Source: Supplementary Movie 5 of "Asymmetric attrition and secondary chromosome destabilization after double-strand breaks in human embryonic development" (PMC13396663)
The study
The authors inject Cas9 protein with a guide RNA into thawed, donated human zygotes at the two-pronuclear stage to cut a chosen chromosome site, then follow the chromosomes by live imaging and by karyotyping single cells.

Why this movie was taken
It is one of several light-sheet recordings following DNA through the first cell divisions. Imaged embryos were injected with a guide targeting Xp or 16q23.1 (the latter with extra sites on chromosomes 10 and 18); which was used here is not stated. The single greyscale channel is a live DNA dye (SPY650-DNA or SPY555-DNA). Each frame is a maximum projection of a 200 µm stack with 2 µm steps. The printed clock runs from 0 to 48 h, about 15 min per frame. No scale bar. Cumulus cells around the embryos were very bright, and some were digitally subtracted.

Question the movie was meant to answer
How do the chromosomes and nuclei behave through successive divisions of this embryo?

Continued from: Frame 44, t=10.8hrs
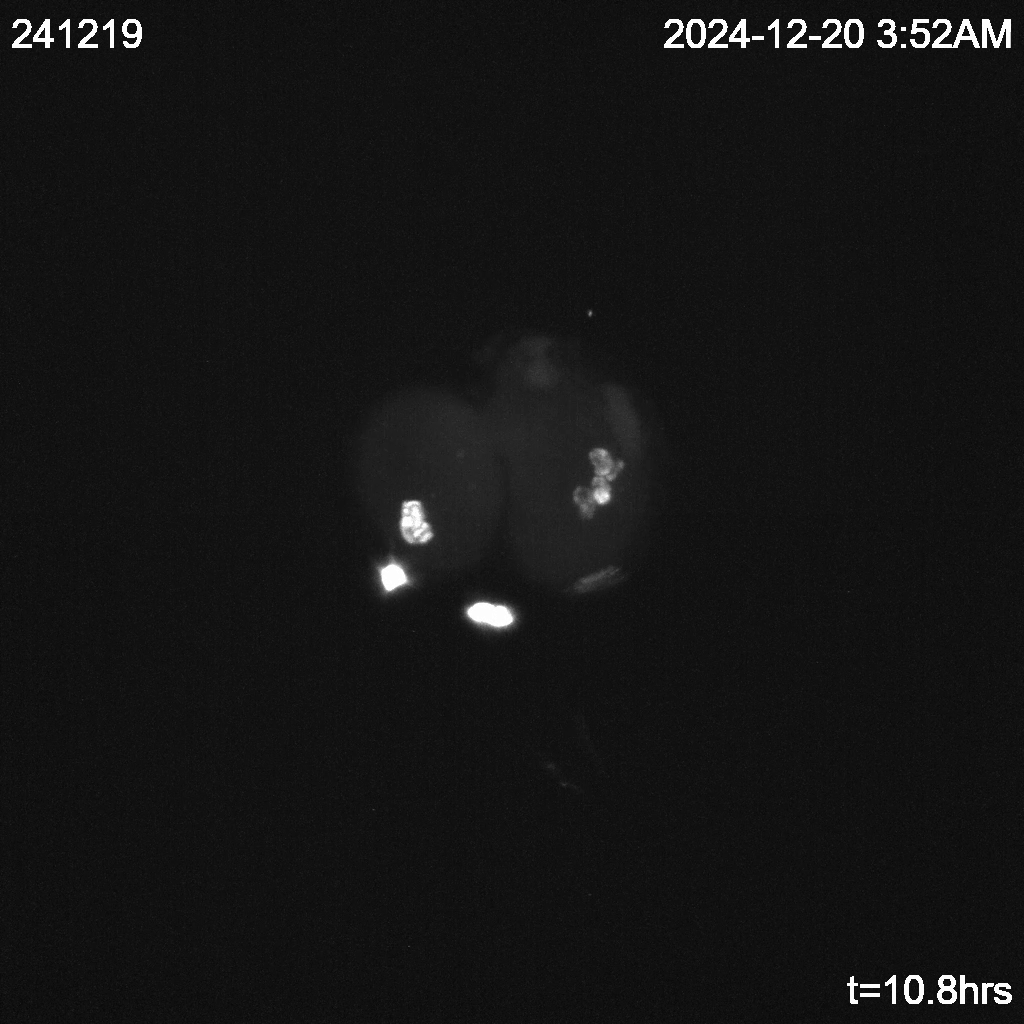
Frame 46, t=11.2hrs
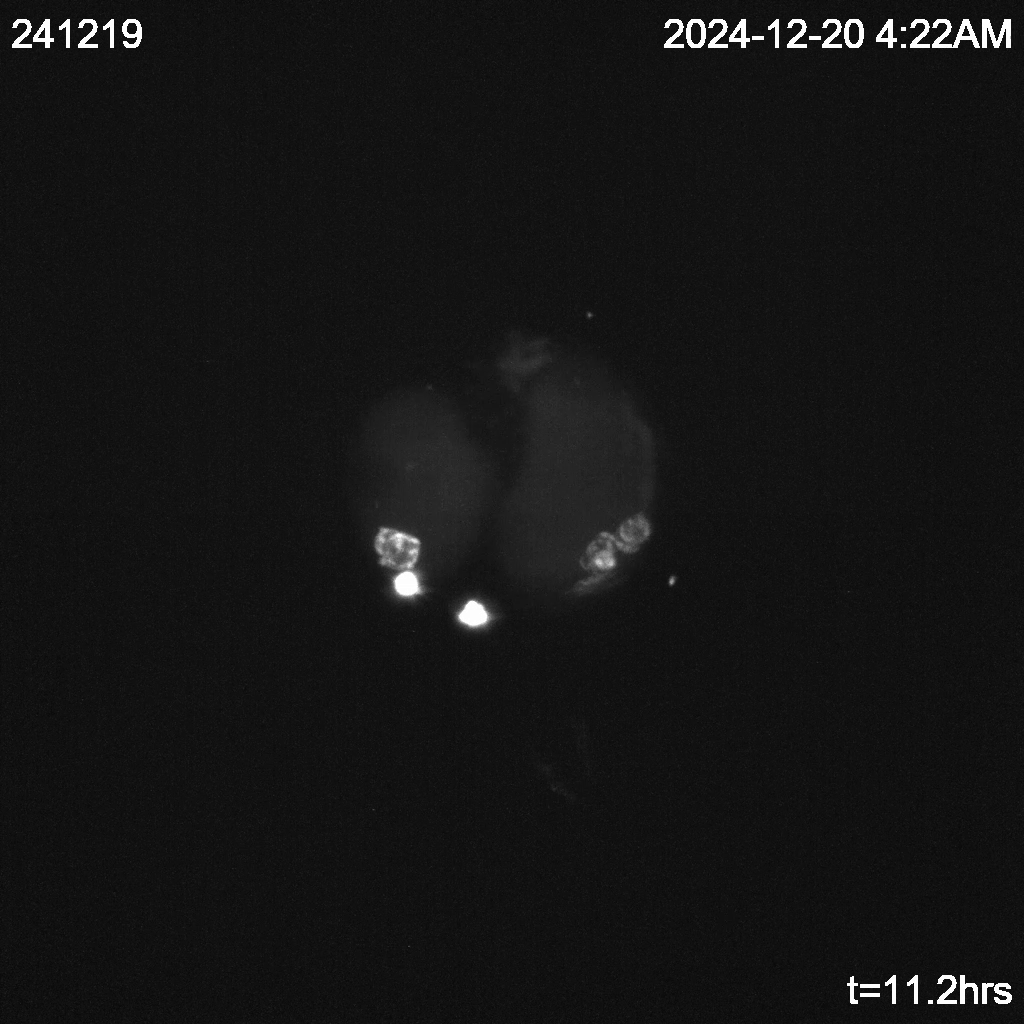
Both blastomeres are rebuilding interphase nuclei after mitosis. In the cell with the brighter DNA set, two rounded lobes at 11.0 h become one larger, blocky nucleus by 11.2 h, with an outlined rim and internal clumps. This probably reflects envelope assembly, nuclear import and chromatin decondensation, with the lobes fusing or overlapping.

The sister's several lobes consolidate into two adjacent rounded bodies, one with a bright internal clump. This supports a binucleate or deeply lobed nucleus, though a thin connection could be hidden. The small side lobe shrinks to a tip at 11.0 h and is no longer distinct, weakening the micronucleus reading; it may have been absorbed or hidden.

The cleft opens at its formerly hazy end while the cells press closer near the cumulus nuclei, so cleavage looks complete, though abscission remains unseen. Both nuclei shift toward that side, perhaps as the blastomeres turn or their cytoplasm flows after cytokinesis. A speck newly seen outside the cells is probably debris.

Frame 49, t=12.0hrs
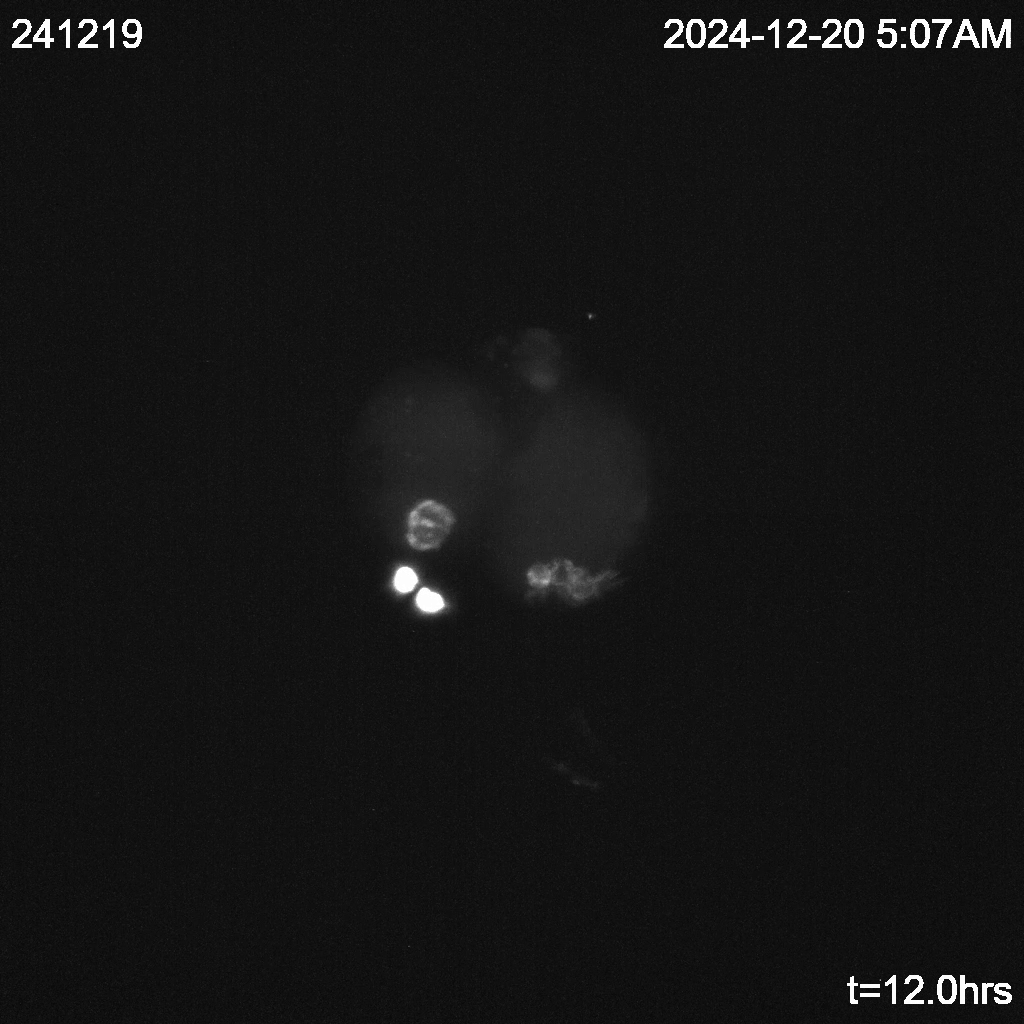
The two blastomeres settle into interphase after cleavage. They become rounder and press together, narrowing the cleft, as expected when cortical tension relaxes after cytokinesis and cell contact spreads. The nearby cumulus nuclei come together only in the last 15 min, perhaps carried by the surface.

In one blastomere, the blocky nucleus becomes rounder and dimmer and moves inward from the cell edge, probably as chromatin decondenses and microtubules begin centring it. Its DNA now forms a rim with a bar across the middle. The bar could be chromatin around nucleolar precursors, or a seam between incompletely merged lobes, since two lobes reappear briefly at 11.8 h.

The sister's two nuclear bodies slide along the cortex toward the cleft, and by 11.8 h they overlap streaky DNA, probably the older elongated patch. The tangle may therefore be superposition. A small round body remains distinct, so a binucleate or fragmented nucleus stays likely, but nuclear rupture or recondensation cannot be inferred.

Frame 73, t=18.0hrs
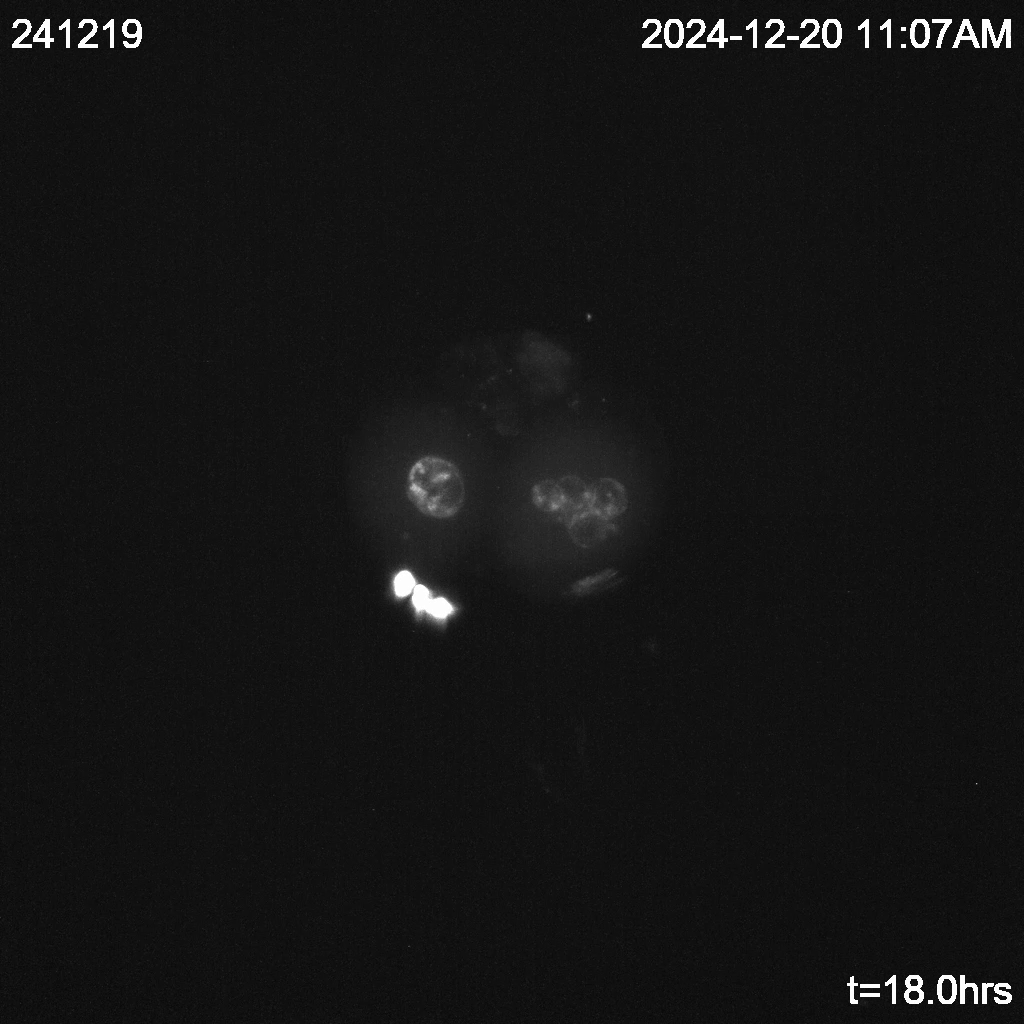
Both blastomeres remain in interphase, growing their nuclei and drawing them inward, while the difference between the sisters becomes plain. One has a single oval nucleus that enlarges and moves toward the cell centre, probably through nuclear import and microtubule-based centring. The bar across it gives way to scattered bright clumps, so a persistent seam is unlikely; these may be heterochromatin around nucleolar precursors.

The sister's DNA leaves the cortex, mainly after 13 h, and by 15-16 h resolves into at least four rounded, rimmed bodies. They stay clustered but distinct to 18 h, correcting my binucleate reading: this cell is probably multinucleate, though hidden connections could make it one lobed nucleus. Separate envelopes around the telophase chromosome clusters would explain it. Human two-cell embryos can do this without Cas9, so the cut cannot be blamed. DNA replication is expected now but not visible.

The streaky patch stays at the cortex, confirming that the earlier tangle was superposition. Faint bodies and specks accumulate above the cleft, probably cytoplasmic fragments.

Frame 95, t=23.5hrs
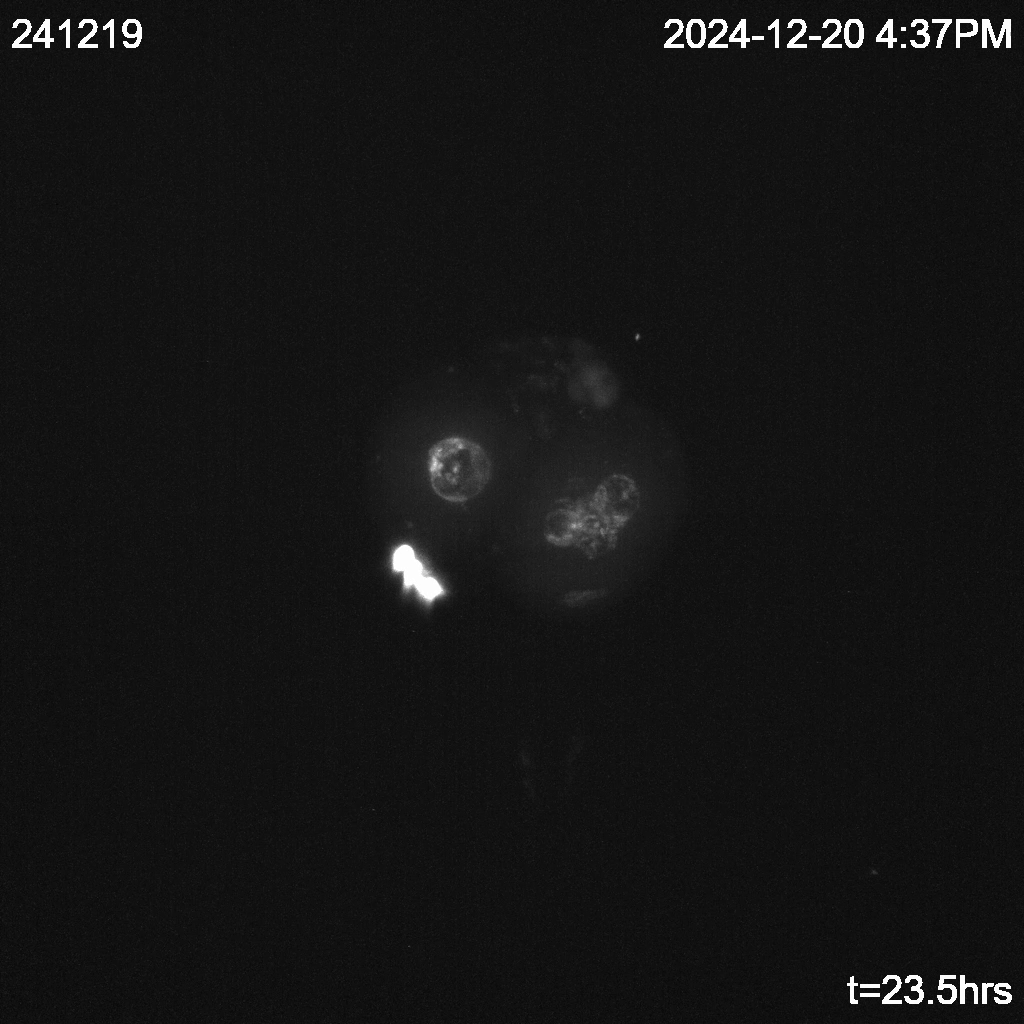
The two blastomeres fall out of step: the multinucleate cell appears to be entering its second mitosis while its sister stays in interphase. The rimmed bodies shift within their cluster but keep smooth outlines until 21.8 h. By 22.5 h the central and lower ones lose those rims, and short, tangled threads fill their place at 23.5 h. Chromosome condensation with envelope breakdown, probably driven by CDK1, fits this timing about 12.5 h after cleavage; rupture of fragile micronuclei is an alternative. Two bodies flanking the tangle still have rims, so its compartments are not responding together, perhaps because small nuclei import proteins or replicate DNA unevenly. No plate has formed, and no lost fragment can be identified.

The sister's single nucleus enlarges slightly and rounds up, with an intact rim and chromatin clumped toward one side around dark areas, probably nucleolar precursors. A dent at 21.8 h smooths by 23.5 h, so it was not lasting damage.

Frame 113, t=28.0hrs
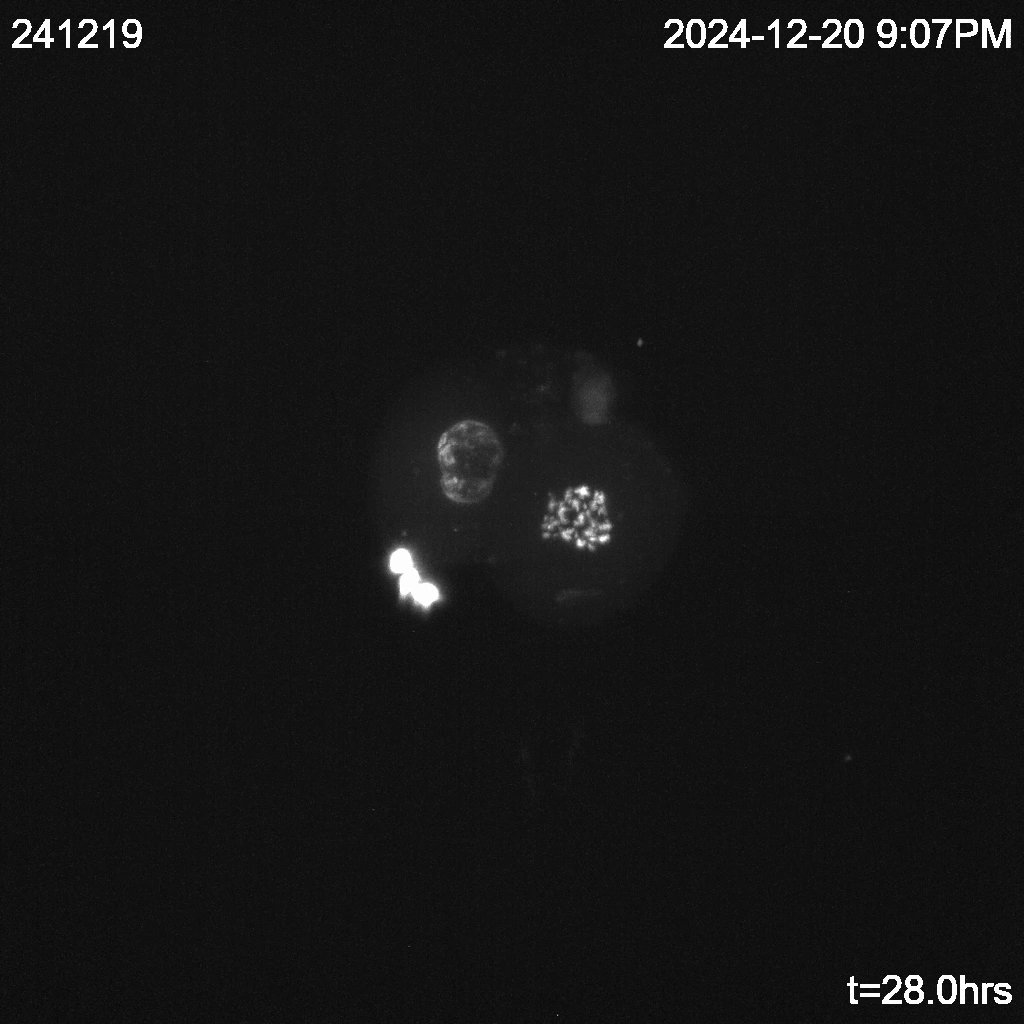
The multinucleate blastomere is now clearly in mitosis, and its separate nuclear compartments have pooled their chromosomes. They condense slowly and out of step: the upper flanking body becomes a basket of distinct threads at 25.0 h and opens by about 25.5-26.0 h, while the other keeps a domed outline to 26.2 h. Within the next 15 min all the threads are drawn together, shrinking the DNA's spread from about 100 to 70% of a cell radius or less and brightening it. This favours staggered mitotic entry over micronuclear rupture, with spindle microtubules probably gaining access only once the last envelope fails.

The cluster stays tight through 27.8 h, then loosens at 28.0 h into many short, separate rods and dots without a clear plate or two sets. A plate seen face-on or an end-on early anaphase is likely at this stage, so neither arrest nor a Cas9-derived fragment can be called. A small dot beside the cluster comes and goes between 27.0 and 27.8 h; it could be an uncollected fragment or overlying debris.

The sister stays in interphase, its rim intact. Its nucleus enlarges, bulges toward one side from 25.0 h, then becomes waisted by 28.0 h, perhaps as cytoskeletal forces deform a soft envelope.

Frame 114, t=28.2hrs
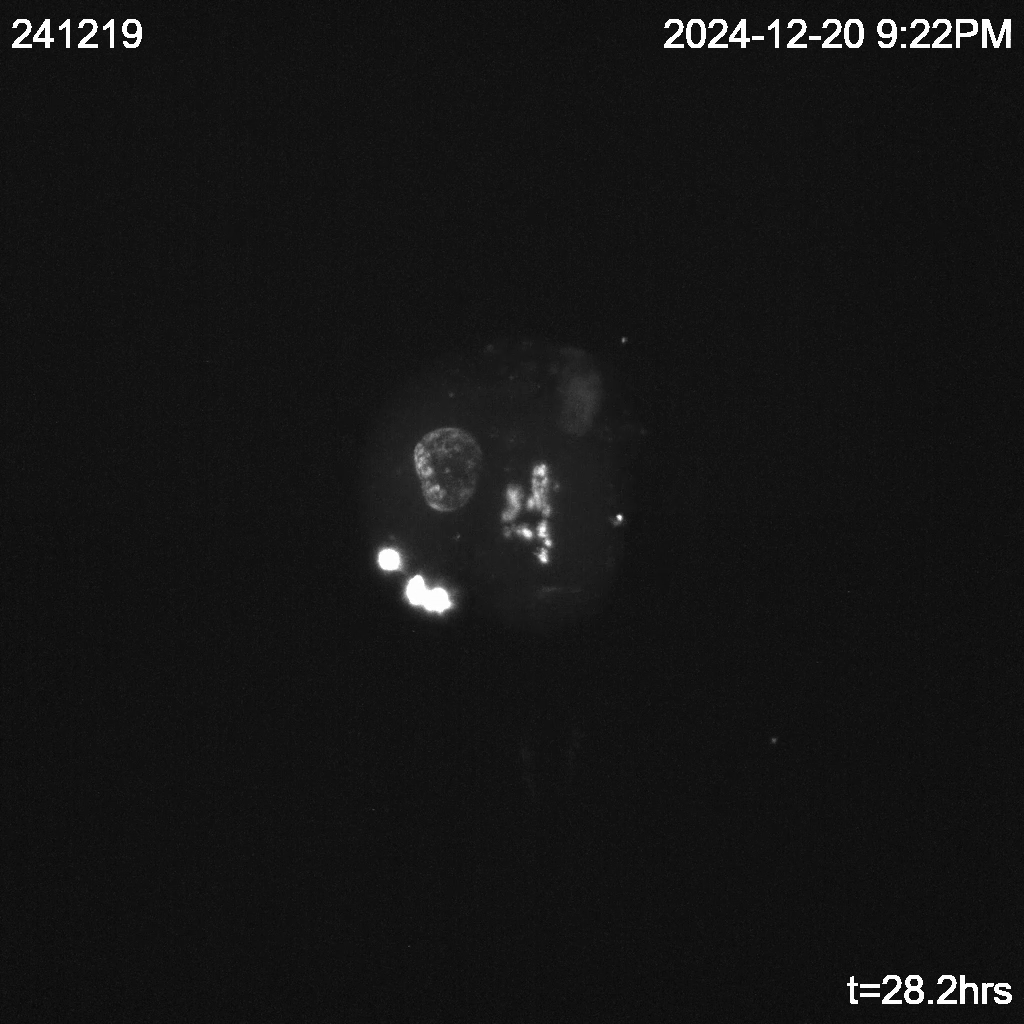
The mitotic blastomere has just entered anaphase, and its chromosomes are not parting into two clean sets. In 15 min the scatter of rods becomes an open, several-armed figure: one long bright column, a shorter column beside it, and an arm of clumps joining them at one end. Cohesin cleavage would explain the abrupt change. The extra arm may be laggards on poorly attached kinetochores, or part of a third set on a multipolar spindle, and spindles that collect chromosomes from several nuclei could favour both errors. A small faint dot lies beyond the longer column, but its origin is unknown.

The viewing angle or cell shape has changed too: the cell's free edge pulls in, the cortical patch narrows and the cumulus nuclei separate. The 28.0 h spread may therefore have been a plate seen face-on, which weakens the idea of cohesion loss. A bright spot now stands at this cell's margin, where a dimmer dot lay over the cell at 27.0-27.8 h. It holds its place while the edge and chromosomes shift, so surface debris or polar-body DNA is likelier than an expelled chromosome, which cannot be excluded.

The sister's nucleus stays in interphase and its waist becomes shallower, so that shape was partly temporary or view-dependent.

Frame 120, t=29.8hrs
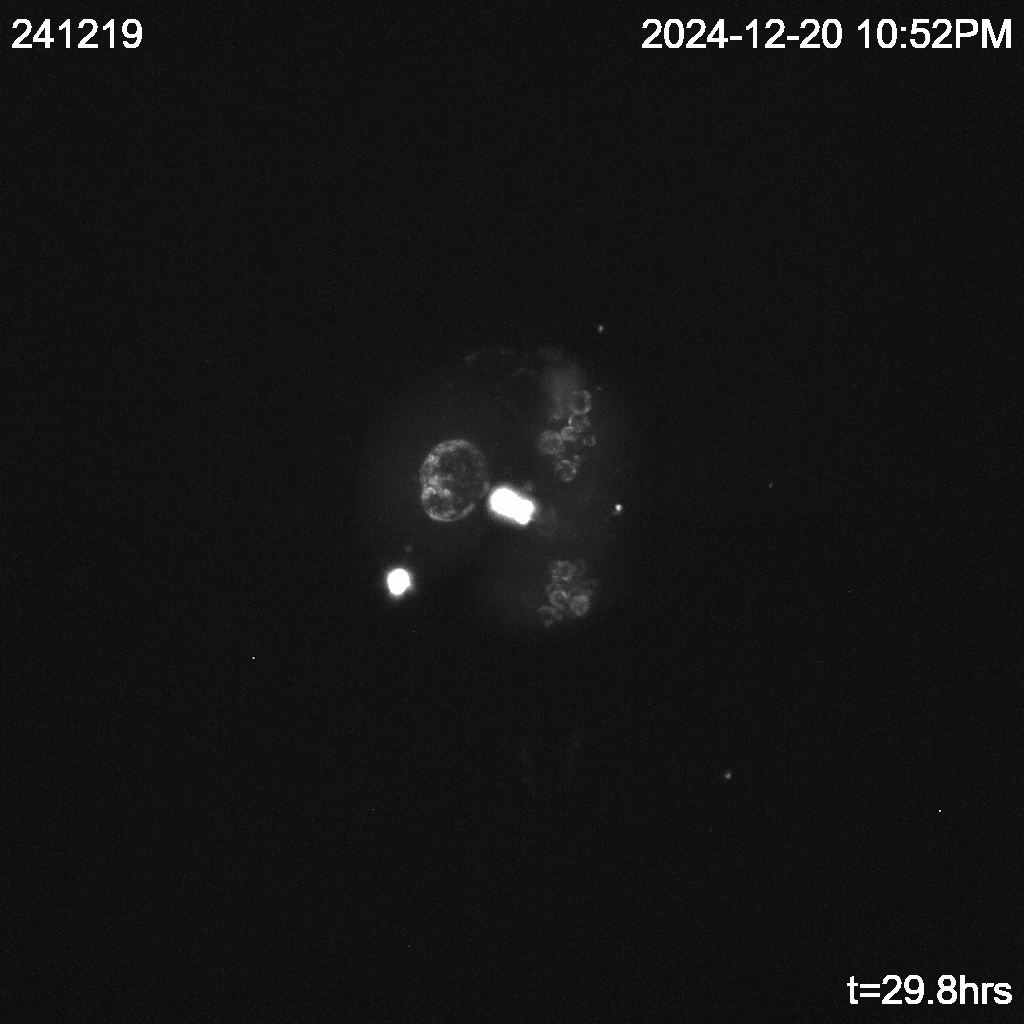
The multinucleate blastomere finishes a rapid anaphase and exits mitosis, but again fails to rebuild a single nucleus, and its DNA probably ends in three groups. By 28.5 h most chromosomes have pulled far apart into two sets, already lumpy with small rimmed bodies. By 29.8 h each set is a loose cluster of at least five dim, rimmed bodies, probably chromosomes or small groups enclosed separately as they decondensed. The two sets part along the length of the long column seen at 28.2 h, so its two ends, not the two columns, were separating.

Small DNA bodies remain in the gap at 28.5 h, supporting laggards. From 28.8 h a broad, blurred patch also lies there and persists beside a small dot; its blur suggests DNA deeper in the embryo. This could be lagging chromatin decondensing in the midzone, or a third set carried away in depth by a tripolar spindle, which other work finds in early human cleavage (PMC5575028).

A dark gap isolates a rounded lower daughter, so the embryo has at least three cells. The cumulus pair jumps toward this gap in the last 15 min, perhaps dragged by the cortex, and its glare now covers part of the midzone. The sister's nucleus stays intact in interphase.

